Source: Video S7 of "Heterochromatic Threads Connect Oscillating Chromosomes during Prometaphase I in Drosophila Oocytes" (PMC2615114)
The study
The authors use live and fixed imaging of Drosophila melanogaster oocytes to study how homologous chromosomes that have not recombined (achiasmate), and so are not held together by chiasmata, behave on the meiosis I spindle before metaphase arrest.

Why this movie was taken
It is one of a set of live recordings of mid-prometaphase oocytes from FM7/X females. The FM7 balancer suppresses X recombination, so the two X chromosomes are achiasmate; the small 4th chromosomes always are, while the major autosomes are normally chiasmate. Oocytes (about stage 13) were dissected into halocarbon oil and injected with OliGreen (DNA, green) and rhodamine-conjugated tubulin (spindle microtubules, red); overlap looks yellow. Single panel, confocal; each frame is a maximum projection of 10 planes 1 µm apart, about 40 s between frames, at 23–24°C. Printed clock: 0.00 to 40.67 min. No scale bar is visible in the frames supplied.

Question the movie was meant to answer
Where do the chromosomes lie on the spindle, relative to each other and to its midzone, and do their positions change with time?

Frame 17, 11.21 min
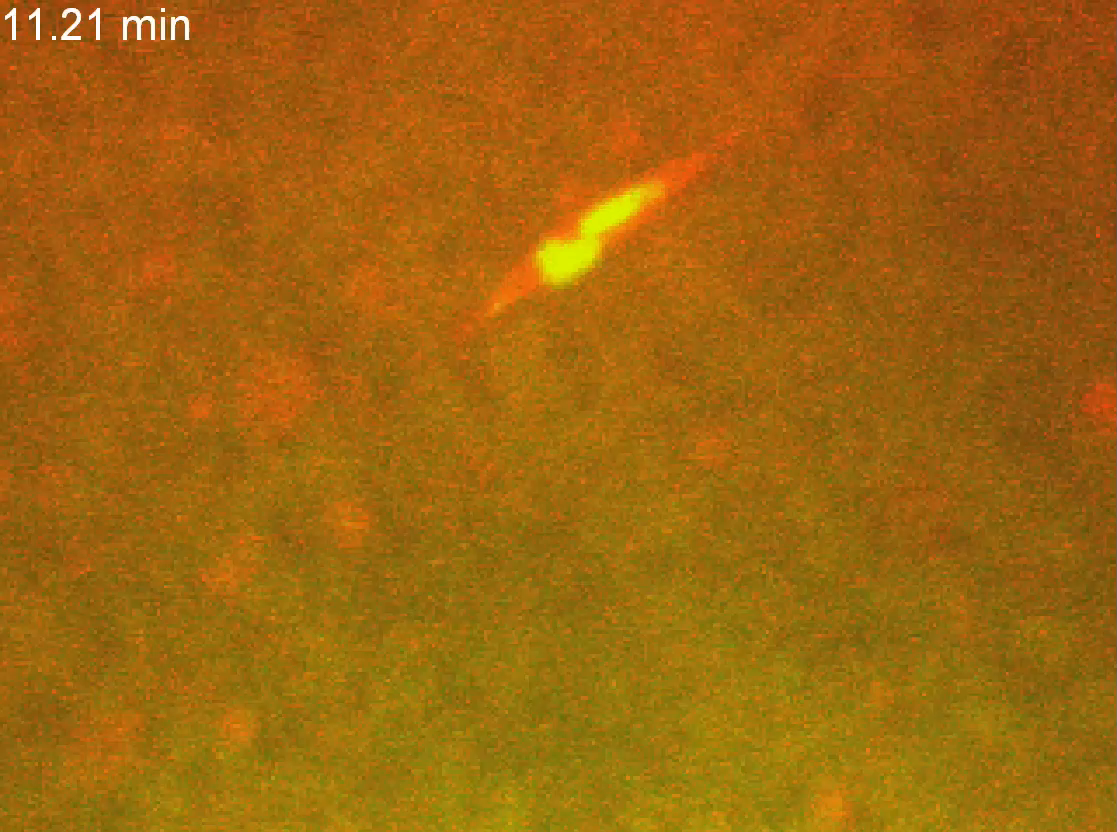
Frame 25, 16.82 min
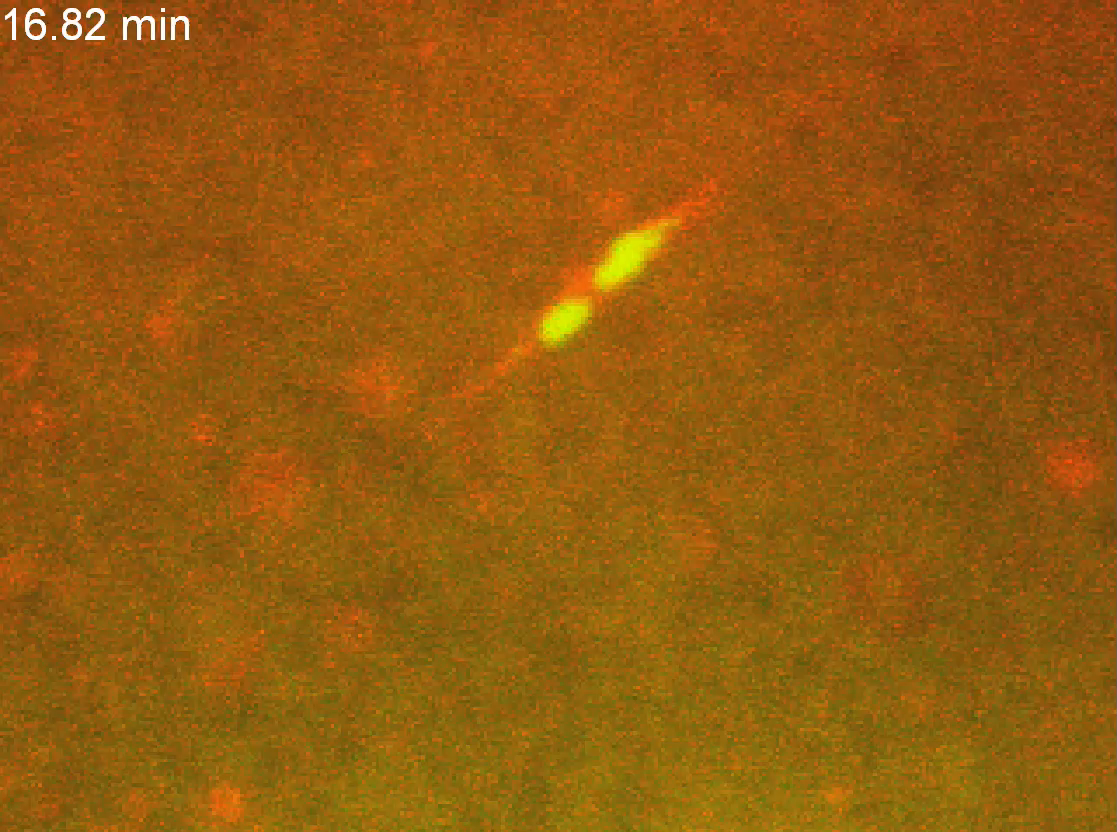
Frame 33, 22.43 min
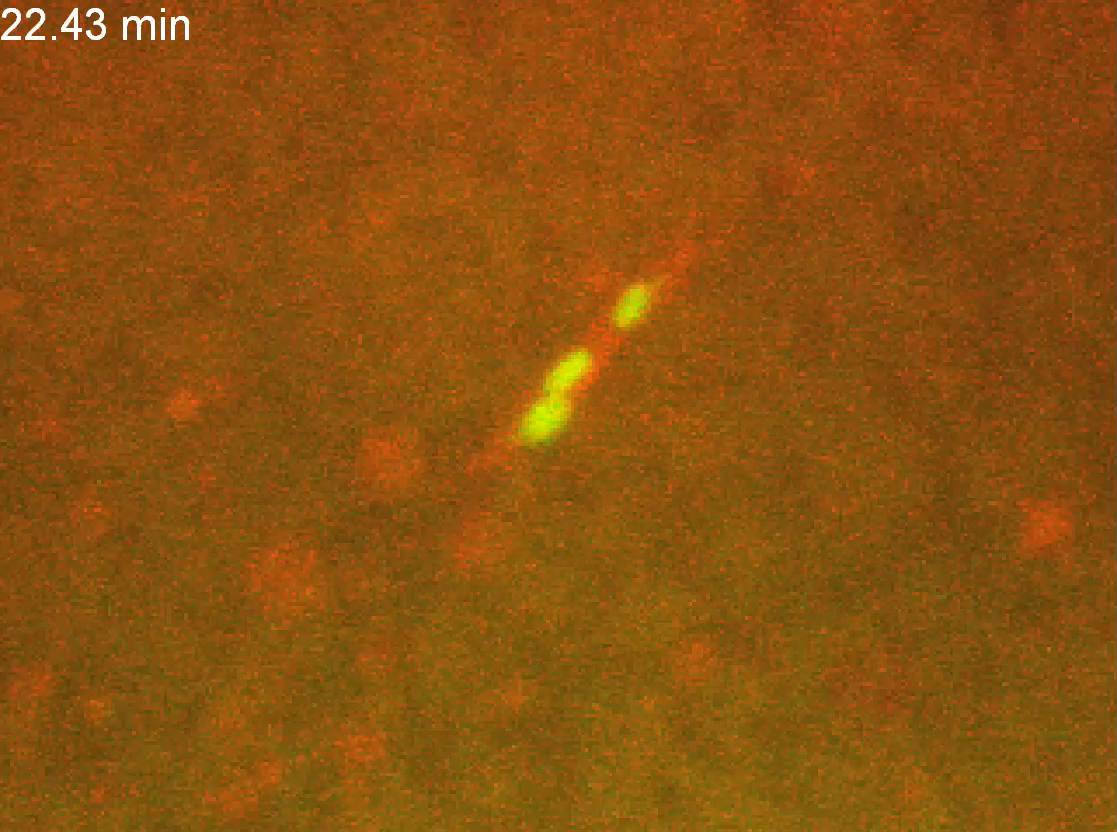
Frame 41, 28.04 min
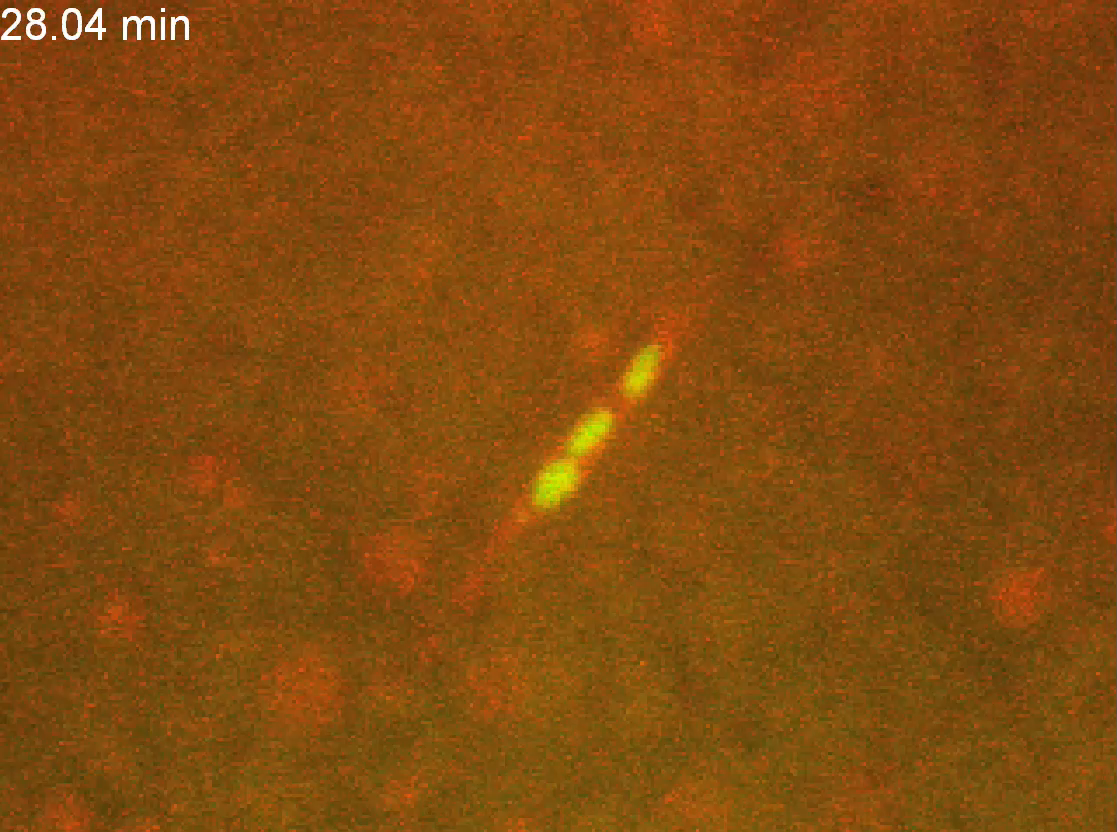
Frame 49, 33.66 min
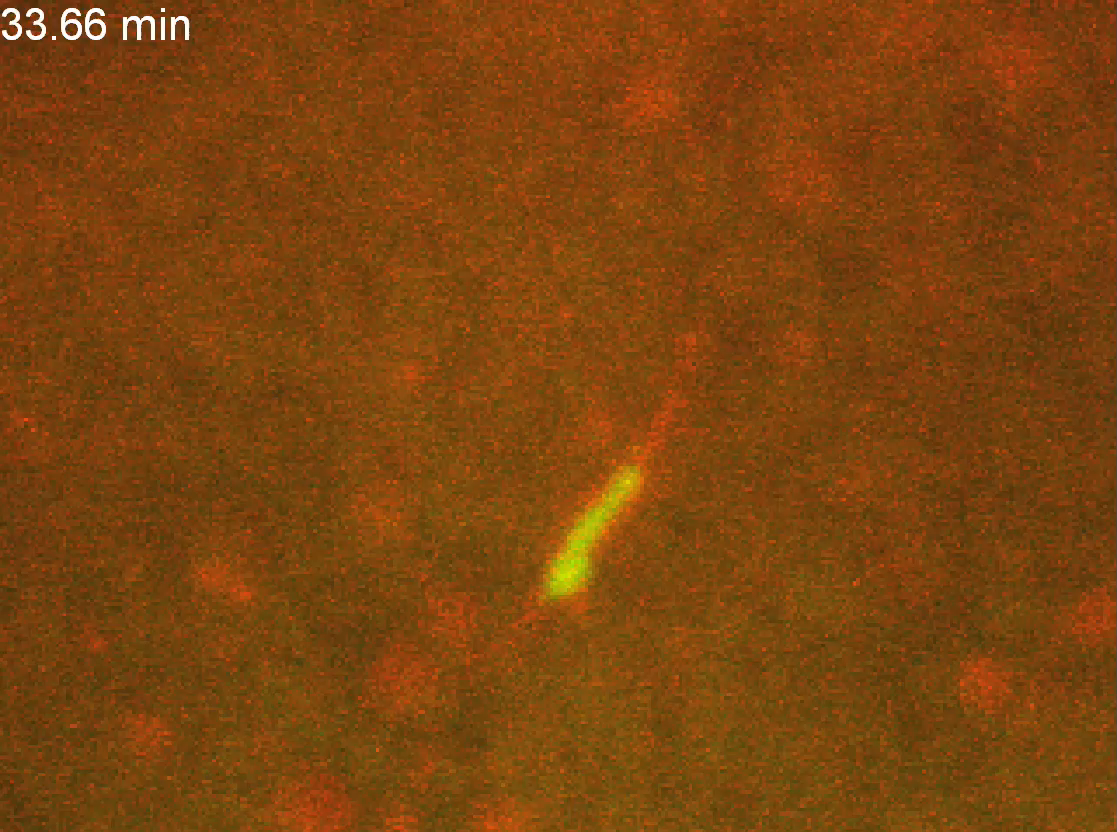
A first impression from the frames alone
The main mass comes apart into three sizeable bodies in single file, as if whole large bivalents separate from each other. The background predicts that the achiasmate chromosomes leave a cohesive autosomal mass. Instead, after compacting by about 14 min, nearly all the DNA divides into two bodies by 16.8 min and three by 17.5 to 18.2 min. All three are far too large to be 4ths, and they stay ordered along the spindle until about 30 min. Inference: they may be chromosomes 2, 3 and the X pair, so chiasmate bivalents would also lose contact with one another. If the lone body holds both Xs, one X must have passed the autosomes while all were merged, because the two early outliers lay on opposite sides. The alternative is that one or more of the bodies mix chromosomes.

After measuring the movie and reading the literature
Fly egg chromosomes slip into single file
In this fly oocyte three large chromosome bodies, most likely the reunited X pair and the two big autosome pairs, line up in single file along the spindle for several minutes, an event the authors themselves report and call slippage of the autosomes.

In Drosophila oocytes the two large autosome pairs are normally held by chiasmata and sit together at the spindle midzone, while X chromosomes that failed to recombine can wander. The first reader saw nearly all the DNA of this FM7/X oocyte divide into three sizeable bodies in single file, and proposed that they are the X pair and the two major autosome pairs.

What cannot be tested here comes first: no chromosome-specific label exists for this oocyte, so the identities are inferred, and the cause of the split is untested.

What is seen is firm. The DNA is one body until frame 24, two at frame 25 and three by frames 26-27. The upper body remains detached until frame 42 and has rejoined at frame 43. The stage is not continuous: three bodies are countable in 14 of 59 frames (27-33 and 39-45), and between these the lower two touch.

DNA amounts support the proposed identities. The two early outliers hold about 12% and 15% of the signal; the later lone body holds about 24% (23-26.5% in 16 frames), well above either single X at four thresholds. The part below the waist falls from 52-58% at frames 17-18 to about 40% from frame 22, a loss of about one X. I infer that the lower X passed an autosome to meet its partner. Against this, the lone body is somewhat short of two Xs (absolute signal 119 against 145, with total signal also fading), early clipping inflates the X shares, and the waist cannot be followed through all merged frames.

The clear file of three recurs in 1 of 5 other movies, S6, also FM7/X (9 of 53 frames), with a hint in S12. Sampled frames of S3, S4 and the single X/X movie S13 show no convincing case, though brief events could be missed.

None of it is new. The source paper reports that autosomes 'slip' in 11 of 16 FM7/X oocytes with both Xs on one side, fully separating in 10, less often in X/X (9 of 53), and cites Figure 4G, a frame of this movie, as its example. It also states that the lower X crossed the autosomes and rejoined its homolog. A later paper names the phenomenon 'autosomal slippage' and counts it in gamma-tubulin mutants. The background given to the first reader left this out.

A possible early start of the slip, before the X crossing, rests on an inconsistent shape measure in one oocyte, and I do not claim it. The finding is real, reasonably interpreted and already published.

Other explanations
(1) Bodies mix chromosomes, for example the lower X stays below and the lone body is one X plus part of something else: about 7%. For: no label; lone body falls short of two Xs. Against: it is 1.6-2 times either single X, and the lower part lost about one X's share. (2) A bivalent's homologs have come apart: about 2%. Against: only three large bodies, which rejoin; not excluded by label. (3) Projection, focus or threshold artefact: about 1%. Against: relative motion, no jump in total signal, upper body detached for 16 frames at four thresholds. Projection may hide or exaggerate contacts between lower and middle bodies. As to cause, oocyte leakage could contribute: the Fig 4 legend mentions slow leaking as a possible source of the later spindle drift; against its being the sole cause, the paper finds slippage in fixed oocytes.

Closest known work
PMC2615114 (opened; source paper): same oocyte, event and identities; nothing of the main finding is left as new. It reports no per-body DNA shares in what I read; those only agree with it. PMC3154956 (opened, passages): nearest other paper; names physical separation of chiasmate autosomes 'autosomal slippage', 42% of gamma-tub37C P162L and 23% of gamma-tub37C 3/Df oocytes, near-total loss of overlap not common in wild type; differs as a mutant study, those figures from prometaphase preparations. PMC4207608 (opened, passages): Top2 RNAi, centromere-led projections, a different phenomenon. PMC2631148 (opened): commentary on the source paper; X movements and threads, not the slip. PMC7202005 and PMC4321026: seen in search only.

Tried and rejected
Early onset of the slip: shape measure not consistent from frame to frame, not claimed. Axial profile minima gave spurious zero-length segments in empty gaps; only main shares used. Watershed over-split the middle body at frame 31, failed on several merged frames, and gave a lower-body share up to 0.49 at frame 36 where the bodies touch. S6 upper-body share drifts from 0.26 to 0.32 in touching frames, so its split there is approximate. Waist cut hit its limit at frames 14-16 and in part at 19-21. Tubulin profile too noisy, and clipped at the DNA, to place the midzone. A first denser count returned nothing and was rerun faster. Lengths in µm not used: the scale bar is only in the figure.

